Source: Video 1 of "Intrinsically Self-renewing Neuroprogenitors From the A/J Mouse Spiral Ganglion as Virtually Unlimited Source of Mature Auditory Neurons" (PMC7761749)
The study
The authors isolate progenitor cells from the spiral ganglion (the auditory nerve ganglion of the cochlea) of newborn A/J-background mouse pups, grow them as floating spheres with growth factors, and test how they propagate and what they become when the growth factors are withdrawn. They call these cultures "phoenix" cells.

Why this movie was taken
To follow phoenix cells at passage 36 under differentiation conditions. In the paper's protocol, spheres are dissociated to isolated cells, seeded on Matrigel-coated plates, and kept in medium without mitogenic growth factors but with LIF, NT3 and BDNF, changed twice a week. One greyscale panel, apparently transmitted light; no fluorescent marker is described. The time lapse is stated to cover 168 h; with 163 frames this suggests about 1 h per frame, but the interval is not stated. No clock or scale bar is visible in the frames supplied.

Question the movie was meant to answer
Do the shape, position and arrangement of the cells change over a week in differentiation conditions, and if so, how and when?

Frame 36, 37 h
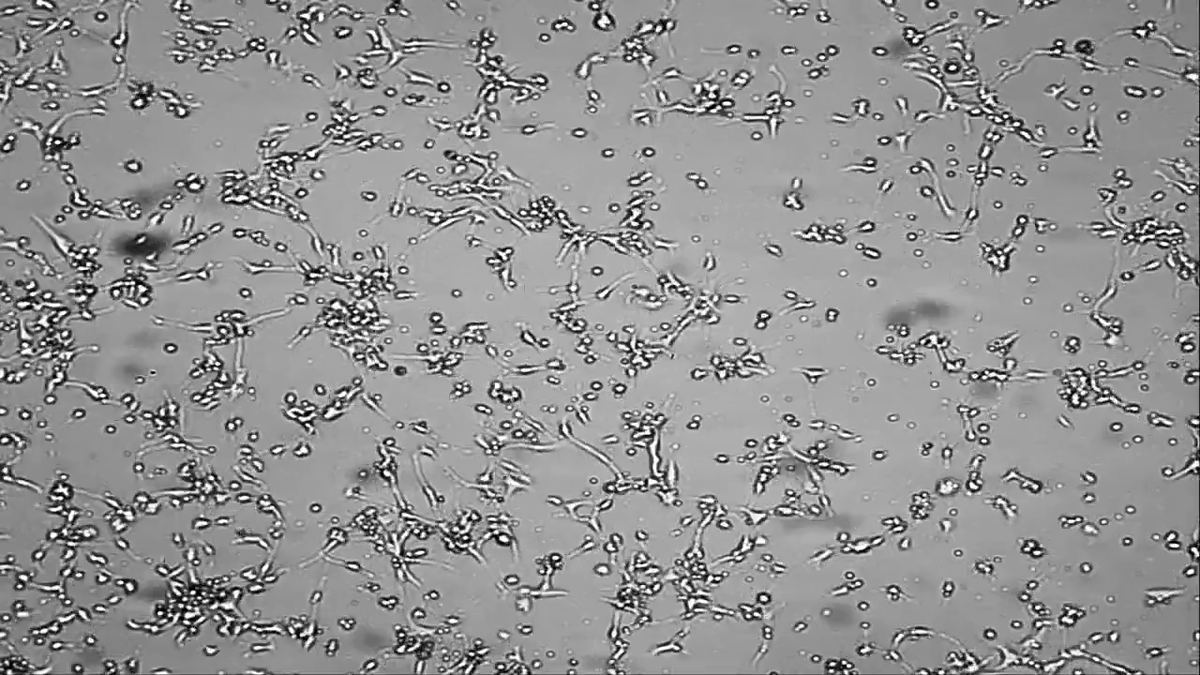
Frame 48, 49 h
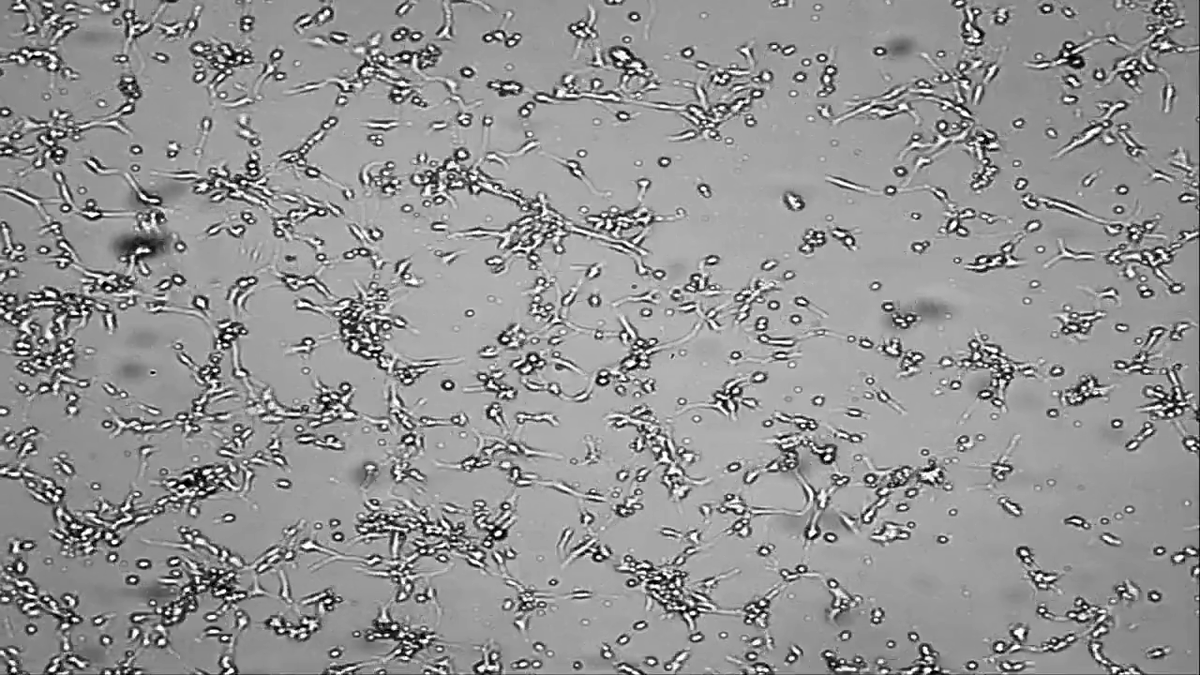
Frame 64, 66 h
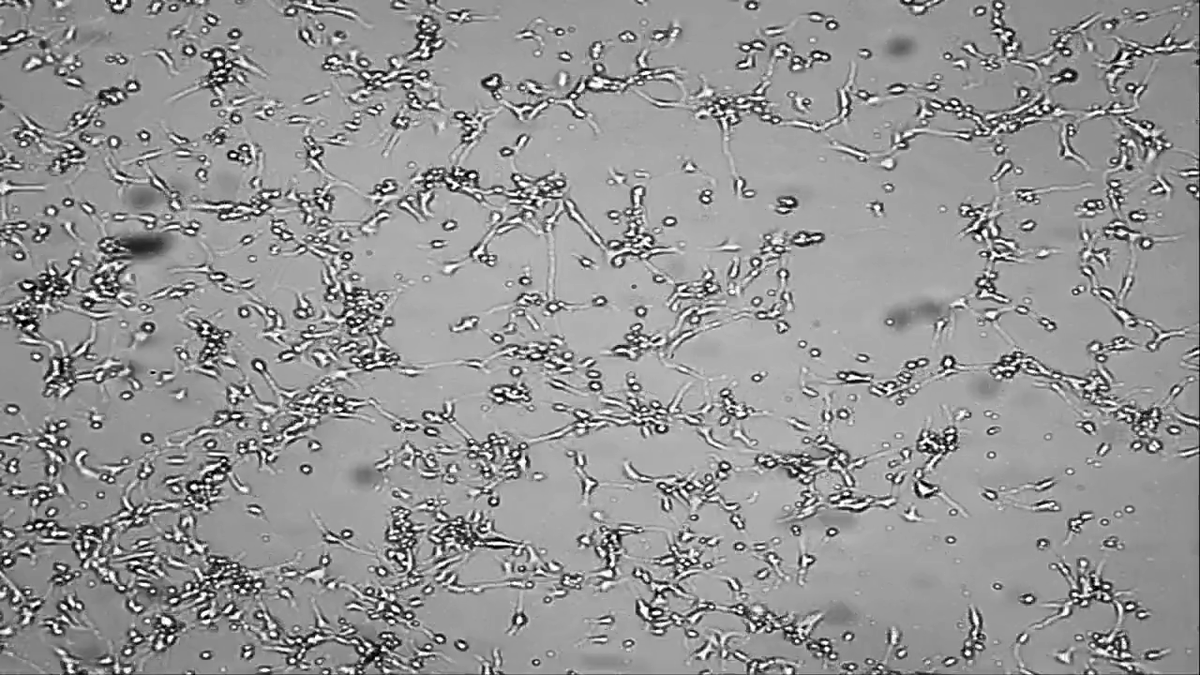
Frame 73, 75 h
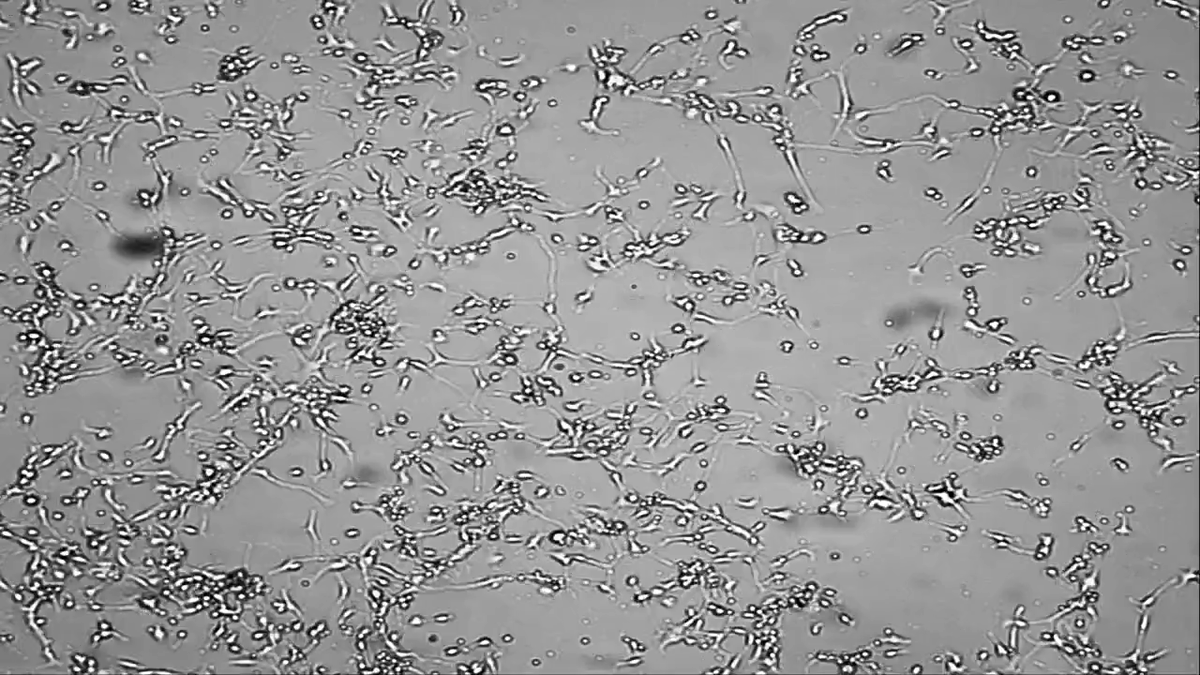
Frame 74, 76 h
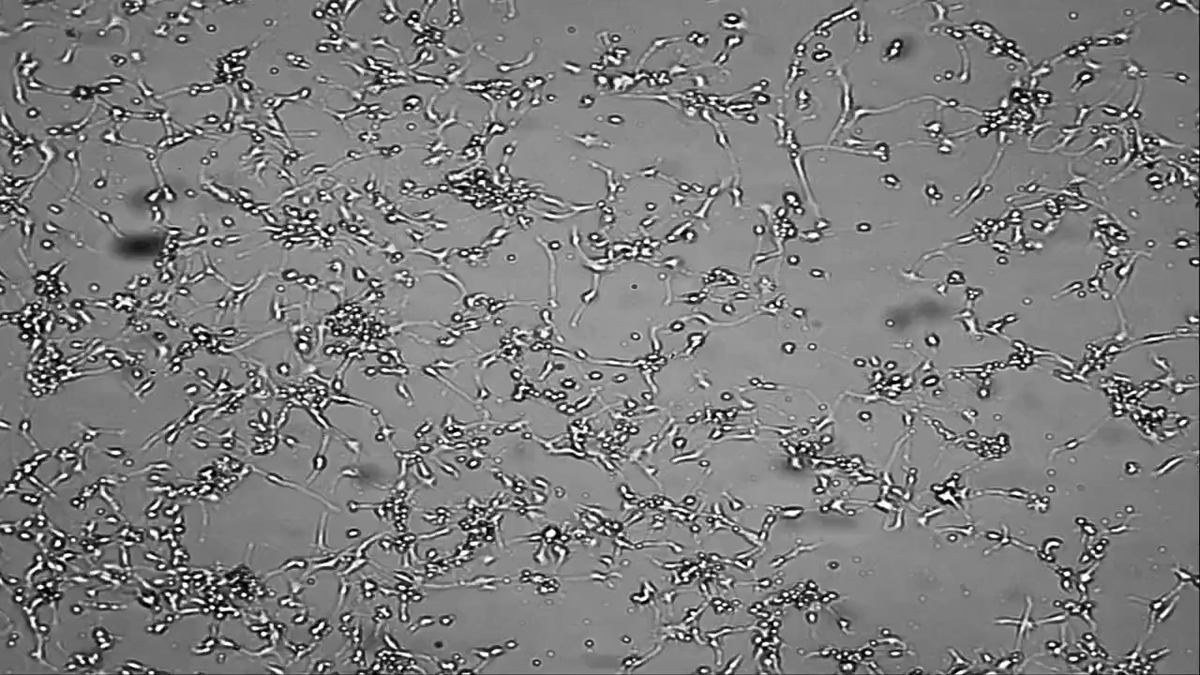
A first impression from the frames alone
A straight strand keeps re-forming on nearly the same line for about two days. Seen: a pale, straight strand or process occupies almost the same vertical line at about 37-38 h, 43-48 h, 52-57 h, 62-77 h and 81-91 h, although the cord above it, the groups below it and its own connections change repeatedly. It is broken into a loose string of cells near 49 h, so it is probably not one continuous cell. The notes treated these as separate links. Inference: the line itself may be remembered. Candidates are matrix deposited or aligned by the first cell, a thin membrane tether left behind, a ridge or fibre in the Matrigel, or one very thin cell that drops out of contrast. If cells write tracks that later cells reuse, this would explain why a network with constant turnover returns to similar routes.

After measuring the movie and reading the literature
Long-lived cell strand, one break, no proven memory
A pale strand between two groups of cells was lost and restored only once in about two days, did not come back along exactly its old line, and otherwise simply stayed, so the movie gives no evidence that cells reuse a remembered track.

First, what could not be tested. The movie has no label, so neither the number of cells in the strand nor any deposited matrix can be seen. A movie-wide test of whether lost strands return to their sites more than chance was tried and is inconclusive. Its lenient forms gave an excess and its strict form none, but it missed this strand's own break and recovered at most 8 of 17 pasted test ribbons. It carries no weight either way.

What is seen concerns one strand. The first reader described a line that keeps re-forming. Hour by hour, the strand breaks clearly once and is restored once. Before the break it is not on a fixed line: it slides sideways by about 25 pixels, three times its own width, between frames 36 and 49. No line is visible there before frame 26 or after frame 110. A scratch, fibre or fixed visible track would not behave like this.

At frame 48 (about 49 h) contact is lost. At frames 49 to 53 a thick finger hangs from the cord with a free end over empty background. At 54 to 55 its tip bends down to the lower group, landing 10 to 17 pixels from where the strand used to end. By frame 57 there is again a thin pale ribbon. From 57 to about 95 the ribbon remains visible and nearly still, and it ends as a cell with its body at the lower end pulls away.

I first concluded that a stump survives the break. A closer look weakens this: at frame 48 no strand is resolved near the cord either, only a round body on the line, and the later finger is thicker than the earlier ribbon. Recoil and re-extension of the same process is plausible, about 55%. A new process from the same point on the cord is the main alternative. Frames 38 to 42 also suggest two cells meeting. Either way the attachment to the cord suffices, and no memory in the substrate is needed, though invisible deposits cannot be ruled out.

The source paper shows clusters joined by long processes, and glial S-100 cells along neurite pathways, but describes no strand dynamics in what I read. Extension and retraction of processes is established for Schwann cells. Substrate memory has been shown in other cells by direct tests. What remains is one ordinary long-lived process, of low interest. The other movie opened cannot test it.

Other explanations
1. Substrate memory (deposited matrix or membrane). Against: about 25 px drift with no visible line left behind, and the tip misses the old line. For: published in other cells, and two lenient versions of a return test showed an excess. Invisible deposits cannot be excluded. About 7%.
2. A new process from the same point on the cord. For: frame 48 and the change in thickness. This would be one real re-formation, explained by a shared attachment point; included in the best explanation.
3. Different cells joining two fixed groups by the shortest route. For: frames 38-42. Against: one ribbon is followable from 57 to about 95. About 8%.
4. Scratch or fibre. Against: no line in the medians of frames 1-26 or 110-163, and the strand drifts. About 1%.
5. One cell always present but out of contrast. Against: a free tip over flat background at 50-53. About 3%.
6. Drift or repeated frames. Registration is stable; near-identical frames occur only at 159, 160 and 162.

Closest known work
PMC3522601 (opened, passages): cultured Schwann cells on laminin, mostly bipolar; processes extend and retract, and a trailing process can become the new leading one. Same: extension and retraction of a process in a possibly related cell. Differs: identified, isolated cells over minutes to hours. What is left here is only one anecdote lasting two days in an unlabelled network.
PMC8257581 (opened, passages): MDCK cells leave fibronectin/laminin footprints that guide later paths, tested with conditioned substrates. Same idea as the proposed memory; not demonstrated here.
PMC10431708 (opened, passages): fibroblast membrane tracks, stable for days, steer cancer cells. Same idea; tracks imaged directly; different cells.
PMC9367963 (opened, passages): same cell line with time-lapse in Methods; no strand memory in the passages read.
PMC9091308 (not opened): hyaluronan-coated vesicle trails.

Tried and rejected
Movie-wide return test: inconclusive, not a null. Lenient versions showed an excess (3.2% against 0.4-0.6%; 11.2% against 3-4%). Strict emptiness (SD <4) showed none: 3.6% (CI 1.6-5.9) against 4.1-4.2% at 15-20 px sideways. An intermediate threshold (SD <5) gave 6.4% (3.7-9.7) against 4.2-4.5% after 2 empty frames, and none after 5. The control failed: the test registers none of this strand's own break (0 sites at every threshold), and pasted copies of the real ribbon were recovered on return in only 4 of 16, 8 of 17 and 0 of 18 trials at full, 0.6 and 0.4 contrast. It therefore counts neither for nor against memory.
Also rejected: nearest-peak tracking, path occupancy, automatic tip length.
Cannot be run on this movie: membrane labelling, matrix staining, decellularised re-seeding.

